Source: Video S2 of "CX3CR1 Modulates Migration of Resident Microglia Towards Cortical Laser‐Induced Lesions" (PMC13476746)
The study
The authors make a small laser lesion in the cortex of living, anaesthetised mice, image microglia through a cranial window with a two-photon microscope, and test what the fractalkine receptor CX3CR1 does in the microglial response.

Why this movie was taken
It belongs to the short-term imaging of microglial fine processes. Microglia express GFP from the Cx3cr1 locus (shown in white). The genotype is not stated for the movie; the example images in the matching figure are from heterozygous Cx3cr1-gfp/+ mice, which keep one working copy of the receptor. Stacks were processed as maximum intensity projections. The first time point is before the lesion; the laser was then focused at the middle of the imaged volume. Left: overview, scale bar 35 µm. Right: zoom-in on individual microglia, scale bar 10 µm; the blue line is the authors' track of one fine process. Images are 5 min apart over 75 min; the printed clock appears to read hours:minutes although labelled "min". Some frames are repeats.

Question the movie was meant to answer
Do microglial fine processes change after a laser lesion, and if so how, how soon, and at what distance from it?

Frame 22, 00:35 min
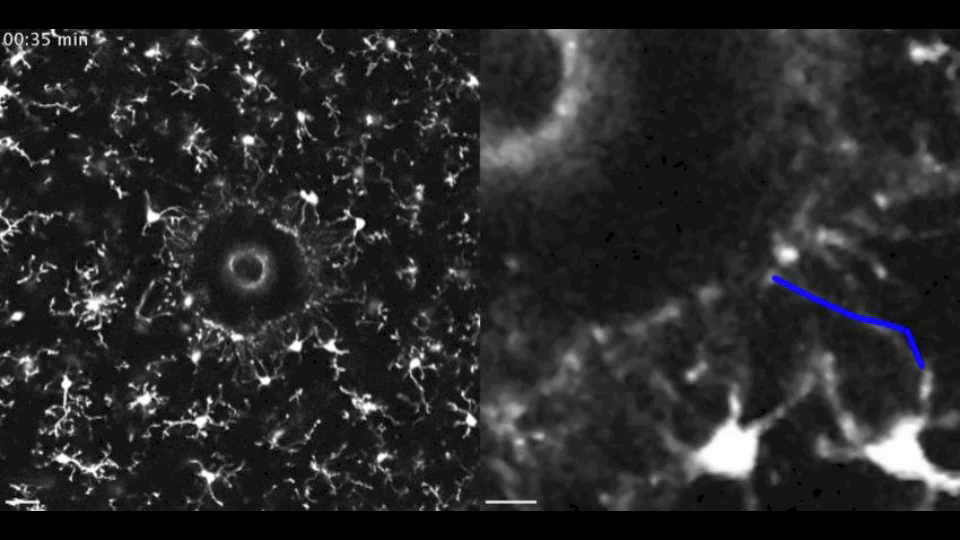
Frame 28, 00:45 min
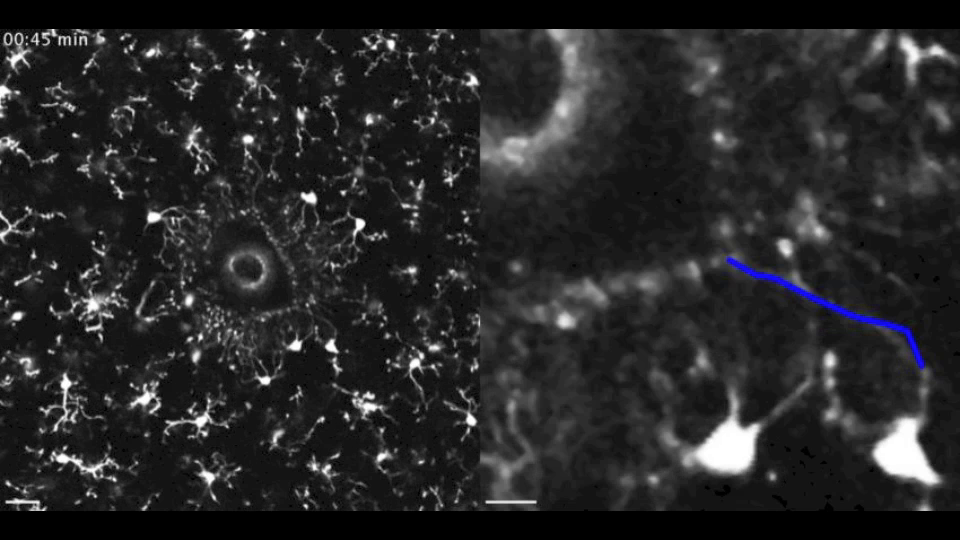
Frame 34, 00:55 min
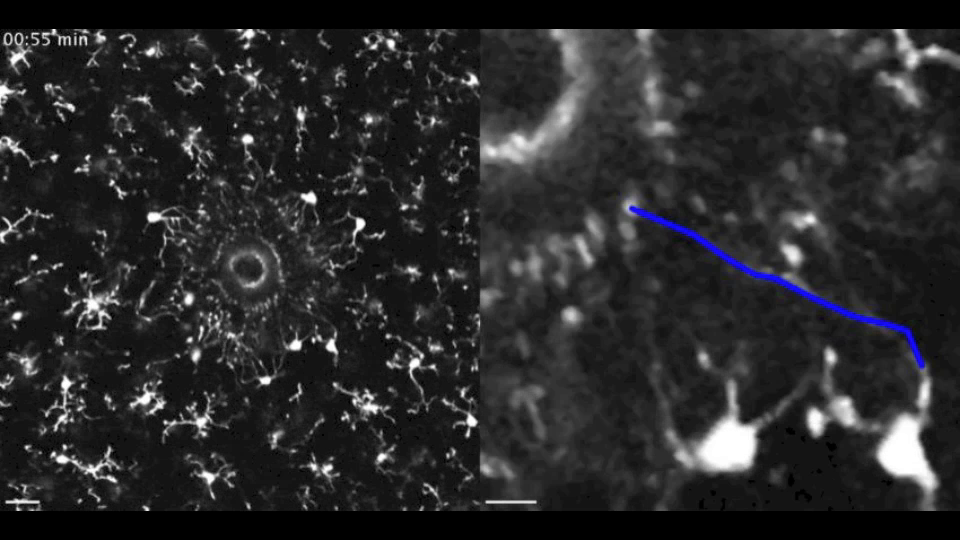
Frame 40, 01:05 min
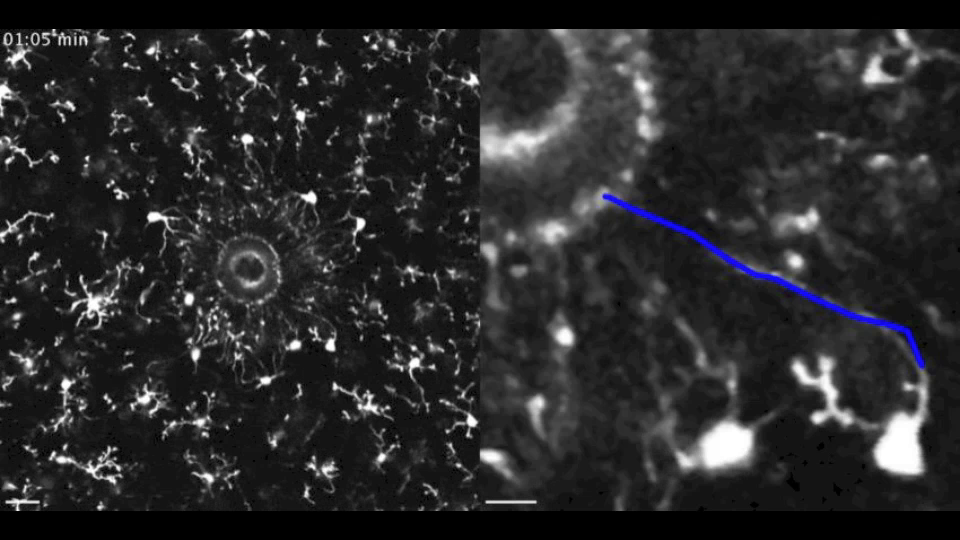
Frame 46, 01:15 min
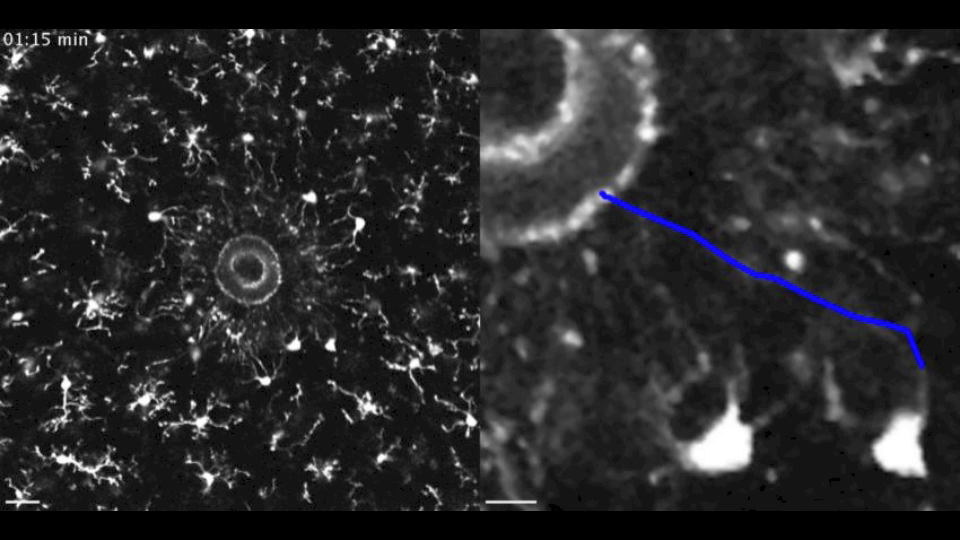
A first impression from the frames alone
Tips arrive at different times but stop at the same radius. On the upper-right side of the zoom, a column of bulbs is already near the final shell radius at 50-55 min, while the lower arc is still visibly farther out. The early column holds nearly the same place through 75 min and the lower arc later stops in line with it. Inference: the stop is set by position (a physical edge, toxic or fluid zone, or saturated ATP) rather than by a fading signal or lack of membrane, which would stop all tips at one time but at different radii. This goes further than the notes, which infer arrival from neighbours lining up.

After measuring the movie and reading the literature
Early and late microglial tips stop at one ring
In one laser lesion in mouse cortex, microglial processes on different sides reached the injury up to about 11 minutes apart, yet in 21 of 23 measurable directions they halted within 2 µm of one radius about 33 µm from the lesion centre, as if place rather than a common switch-off time set the stop.

When a small spot of cortex is destroyed by a laser, nearby microglia send out processes whose bulbous tips close in on the damage. The first reader saw upper-right tips reach their final place early and stay, while the lower arc came later and stopped in line, and inferred that place, not time, sets the stop.

What is missing comes first. This is one lesion, projected from depth, sampled every 5 min. Lesion size was not varied and nothing marks dead tissue, so the cause of the stop is untested. The other two movies do not sample the first 75 min.

The observation itself holds around the whole lesion. In the overview I traced the front in 24 sectors and dropped one with a tracing error. At 45 min the front is ragged (48.5 ± 6.8 µm); by 75 min it is a circle (33.6 ± 1.4 µm) concentric with the core. Arrivals run from 48 to 59 min, while 21 of 23 stop radii lie within 2 µm of the median. Between 55 and 60 min, 6 of 7 arrived sectors stood still while 11 of 16 others kept advancing. In 20 of 23 sectors the front changed by no more than 1.5 µm after arrival. Drift and repeats do not explain this.

A signal fading everywhere at once is therefore a poor sole explanation, and closure of the full ring is not required. A stop set mainly by local position fits best. The mean ring radius is close to the outer limit of an autofluorescent haze present before arrival (31-34 µm), which hints at an edge of damaged tissue.

Several measurements go the other way. Haze edge and stop radius do not match sector by sector (r 0.15-0.36). Later sectors stop about 2 µm farther out (r 0.49), which could mean slight off-centring or a small time-dependent component. A fixed attractant level, or contact among neighbouring tips, cannot be excluded.

The paper does not report this. It measures length, velocity and lesion diameter by 45 min, and Figure 3 ends there; in this movie 0 of 24 sectors had arrived at clock 45 min. Figures S2 and S4 concern later stages.

Ring-like convergence at constant speed is published (PMC6513965), as is a sector-wise front tracker (PMC5783715); from memory, Davalos 2005 describes a containing sphere. What is left as new is the comparison of stop times with stop radii in one lesion: a real but modest detail.

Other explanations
1) Signal fading everywhere at once: disfavoured as the sole cause. Had all sectors stopped at one clock time between 40 and 55 min, radii would differ by SD 4.0-6.8 µm; observed 1.5. But all sectors finish within about 11 min and late ones stop slightly farther out, so a minor fading or outward-moving component remains possible. 10%. 2) Membrane or length limit: would not by itself give a circle concentric with the core; process lengths per cell were not measured. 3%. 3) Attractant saturation or a fixed-concentration contour: also position-set; the halt within about one frame fits an edge, but 5-min sampling cannot separate them. 25%. 4) Contact or crowding among neighbouring tips: full-ring closure is not needed, since 3 arrived sectors stood still at 50-55 min with 20 unarrived; 2 of these 3 already had an adjacent sector more than 4 µm out. Contact within an arc is untested. 15%. 5) Projection outline of a three-dimensional shell: can alter apparent radius and order of arrival but not make stopped and moving arcs coexist; inner annulus 57 at 5 min, 62 at 75 min, so no clear filling. 6) Drift, repeats, display change: there is an intensity step at frame 19 (30 min), before the stops; drift is at most 0.2 px. Excluded as cause.

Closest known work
Nearest opened: PMC6513965 (passages): in vivo photodamage in mouse cortex; processes form a ring-like structure whose front approaches at constant velocity; injury size defined by the autofluorescent sphere. Same: ring, steady speed, halo. Left as new: comparing stop time with stop radius around one lesion. PMC5783715 (passages): hippocampal slices; algorithm gives front distance in 32 radial sectors; same kind of measurement, stopping place not analysed in the passages read. PMC4634193 (passages): slices; front velocity through concentric rings; some single processes stop abruptly on the way to an agonist pipette. PMC4424843 (passages): processes spread toward laser injury, citing Davalos 2005; no stop radius. From memory, not opened: Davalos 2005 describes a spherical containment of the lesion by process tips, which would make the common shell itself known.

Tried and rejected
First polar trace had row and column of the centre swapped, discarded. First sector script crashed at array edges, corrected. My earlier arrival range of 48-63 min rested on a tracing error in sector 11; without it, 48-59 min. Haze edge against final radius by sector: not found. Arrival against final radius: weak positive relation, against an exactly common radius. Core radius against final radius: r 0.14. Moving the centre by 2 px changed the final SD to 1.5-2.6 µm, still below 5.8-6.8 at 45-50 min. Inner-annulus filling: not clearly seen. Traces before 30 min not used.

